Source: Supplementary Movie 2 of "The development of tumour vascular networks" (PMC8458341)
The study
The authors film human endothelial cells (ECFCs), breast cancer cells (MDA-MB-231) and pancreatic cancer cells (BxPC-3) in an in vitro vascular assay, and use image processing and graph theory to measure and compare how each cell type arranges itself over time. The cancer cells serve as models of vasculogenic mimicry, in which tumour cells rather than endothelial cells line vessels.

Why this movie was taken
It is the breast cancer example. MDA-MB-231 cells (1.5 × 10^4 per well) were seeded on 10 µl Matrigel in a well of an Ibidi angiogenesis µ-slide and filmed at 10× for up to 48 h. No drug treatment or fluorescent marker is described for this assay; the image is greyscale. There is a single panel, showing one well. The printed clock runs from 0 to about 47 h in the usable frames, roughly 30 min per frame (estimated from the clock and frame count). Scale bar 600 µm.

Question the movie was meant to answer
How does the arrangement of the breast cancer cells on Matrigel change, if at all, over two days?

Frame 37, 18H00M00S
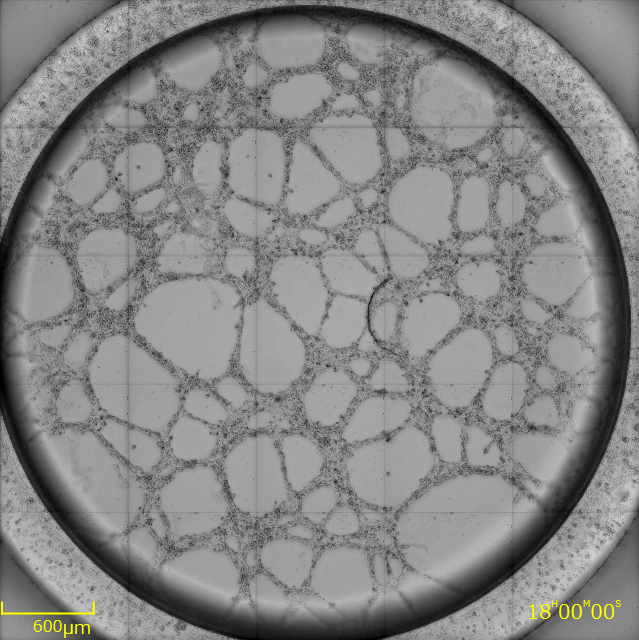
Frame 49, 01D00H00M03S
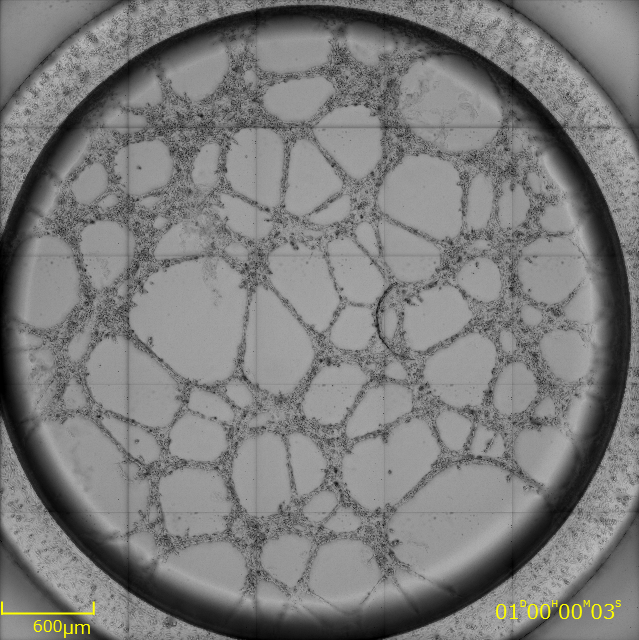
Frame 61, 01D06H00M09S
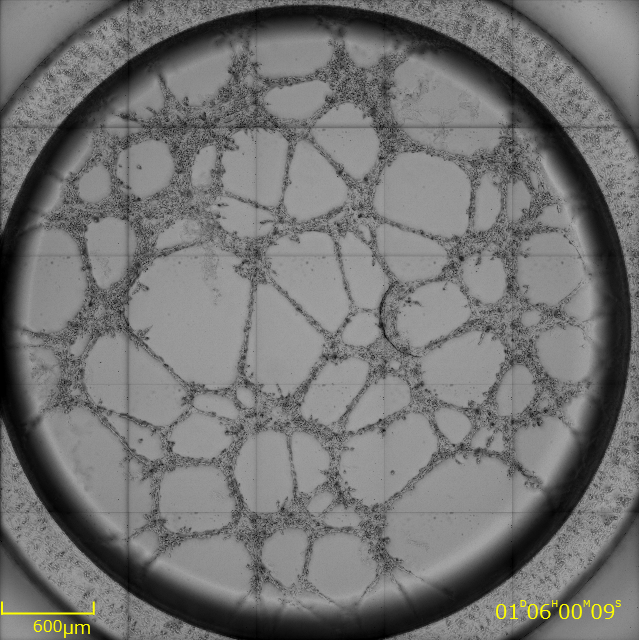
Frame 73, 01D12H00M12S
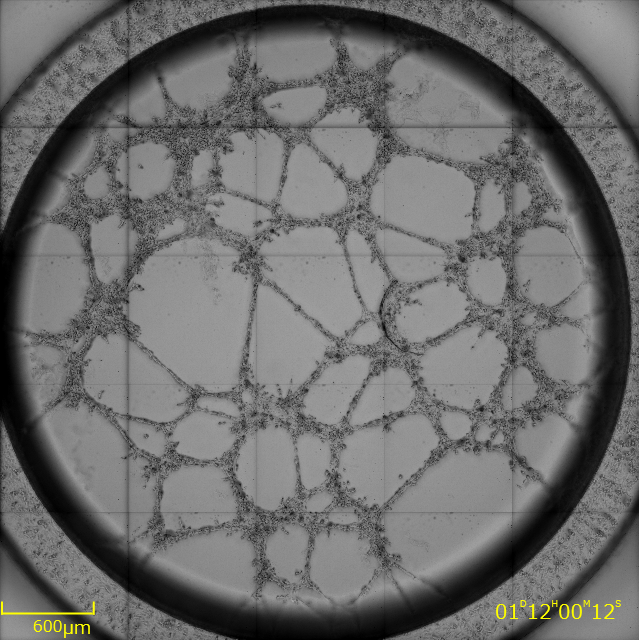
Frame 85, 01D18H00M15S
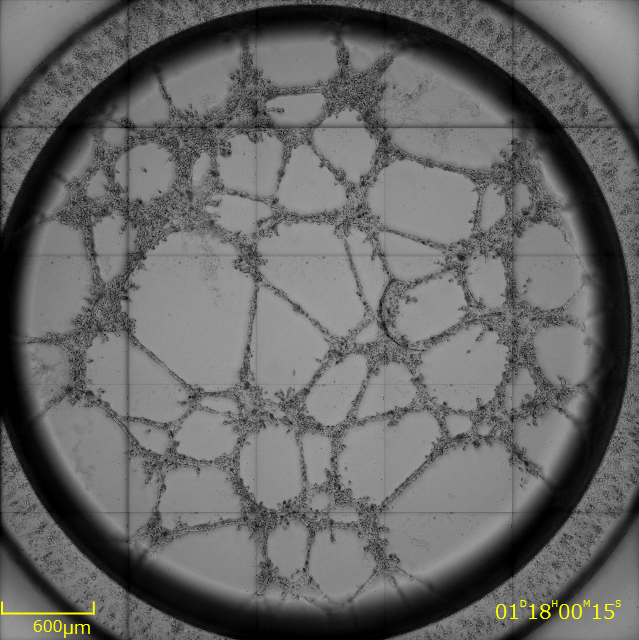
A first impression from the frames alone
A clump of cells appears to travel along a taut cord and merge into the node at its end. Seen: a small spiky clump on an otherwise smooth cord lies clearly away from the upper node at 24 h. In successive frames it lies nearer the node, and by about 36 h it is part of the node's edge. The cord stays straight throughout. By the scale bar the shift is roughly 130 µm in 12 h, about 10 µm per hour. A similar clump is visible lower on the cord from about 20 h, but its identity with this one is less certain. Inference: cells may flow along tensed strands into nodes, which would explain thin partitions, fattening nodes and late spikes near nodes. Alternatively the node spreads along the cord, or the cord slides with its cells. The notes treat strands as static tension elements and do not describe this transport.

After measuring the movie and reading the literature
A clump rides a moving strand into a junction
In one film of breast cancer cells on soft gel, a clump of cells on one long strand moved together with the strand beneath it into the dense junction at its end, while the far end of the same strand moved the opposite way.

What is missing comes first. The tests that would settle cause (nuclear labels, gel beads, a myosin II inhibitor) cannot be run from these films. A mass balance and a numerical trace of the node edge were not made. Two source figures (2 and 3) were not opened.

Cells seeded on Matrigel form a net whose spaces merge. The source paper counts edges and junctions but, in what I read, does not follow movement within a strand. The first reader saw a clump on one long cord approach the left node and proposed flow along tensed strands.

The observation is right, for one clump on one cord. It grows from a small sprout at about 19 h and joins the node edge by 34-36 h, travelling about 116 um in 10.5 h. Its trace is unbroken.

The clump moves with the cord beneath it: 12.3 against 13.5 um/h, difference 1.2 [-0.8, 3.3]. It did not crawl over a still cord. The far end moves the opposite way, the cord stretches at 4.3 [3.4-5.0] um/h per 100 um and its middle thins from 50 to 27 um. The node also moves outward, and the clump's speed excess over it, 2.9 [-0.3, 6.3], is not resolved; that the clump gains on the node rests on its position relative to an edge judged by eye.

Generality is limited. Seven of 15 cords stretch significantly and none shortens, but only three clearly move oppositely at their ends. Of the seven, two thin clearly, three hardly change and two thicken. So flow as a general explanation of thin partitions is not supported. Stretching fades after about 30 h. Late in the film, clearly only in frames 85-95, this cord's middle moves toward the other node. No second clump ride was seen among the other 14 cords.

At the same hours cords move faster here (median 4.2 um/h) than in the pancreatic (1.0) or endothelial (0.8) film, with 12 of 15 above the fastest endothelial cord. Endothelial cords stretch earlier, so network age matters, and there is one well per cell type.

Carriage of the clump with its cord is seen. Tension as the cause is inferred, and outward crawling within the cord is not excluded. PMC6834294 already describes co-movement of cells and gel, creep and necking under contractility. What is left as new is small: one measured clump ride and a few cords with a divide. Ten keyword searches are not exhaustive.

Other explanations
1. Clump crawls over a stationary cord (about 7%). Against: core beneath moves at 13.5 um/h, difference 1.2 [-0.8, 3.3]. Caveat: the clump root adjoins the core band, which could bias the two alike.
2. Node spreads over still cells, or clump and node simply retreat as one body (about 10%). Against spreading: core moves, unbroken clump trace. For joint retreat: node interior moves outward 9.4 um/h and clump minus node is not resolved. Against: the clump visibly closes on a nearly still edge, judged by eye.
3. Different clumps in turn (about 1%). Against: continuous trace, texture match 0.7-0.9 per step.
4. Stage or gel drift (about 2%). Against: opposite signs along one cord; fixed dirt and stitch lines; two gel dots only 2-2.6 um/h. One unexplained fast dot and one drifting loose cell remain.
Within the favoured reading, passive drawing-out and active crawling of all cord cells are not separable here.

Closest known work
Nearest: PMC6834294 (opened; Matrigel patterning reflects multicellular contractility). A431, HT29, 3T3 and endothelial cells: cells and local gel move together, elastoplastic creep with necking, long narrow clusters break and retract. Same assay and mechanism class. It reports 'a complete lack of expansion in any part of the structure', whereas this cord lengthens. Different cells, a few hours; passages read give no velocity profile along one cord and no carried clump. Left as new: the measured co-movement of one clump with its cord, and opposite end velocities in 3 of 15 MDA-MB-231 cords.
PMC6327038 (opened): endothelial networks need actomyosin force and matrix recruitment; no cord transport in passages read.
PMC12074657 (opened): endothelial network coarsening, thin branches and thick nodes; no cord flow in passages read.
PMC6590889 (opened): MDA-MB-231 cells move along fibroblasts in 3D Matrigel; different setting.
Parsa 2011 known only through PMC12074657.

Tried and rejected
Automatic cord segmentation caught stitch lines; hand-drawn cords used instead, a possible selection bias. Clump centroid speed (8.1) replaced by texture speed (12.3), a check. One endothelial cord (h) dropped from the speed comparison for failed tracking. 'All 15 breast cords move' withdrawn: the slowest three (1.6, 2.0, 2.1 um/h) overlap the other movies (pancreatic up to 1.6, endothelial up to 3.1). 'Breast-specific stretching' rejected: endothelial cords stretch at a median 2.1-3.0 um/h per 100 um in frames 21-49, and the slope difference breast vs endothelial is p=0.29, vs pancreatic p=0.049. Median speed is higher in breast in every window, but early breast matching is poorer (0.78-0.83 usable), which can inflate speed. Not run, no calls left: mass balance, numerical node edge, reversal in other cords. Not possible from these films: nuclear tracking, gel beads, myosin II inhibition.

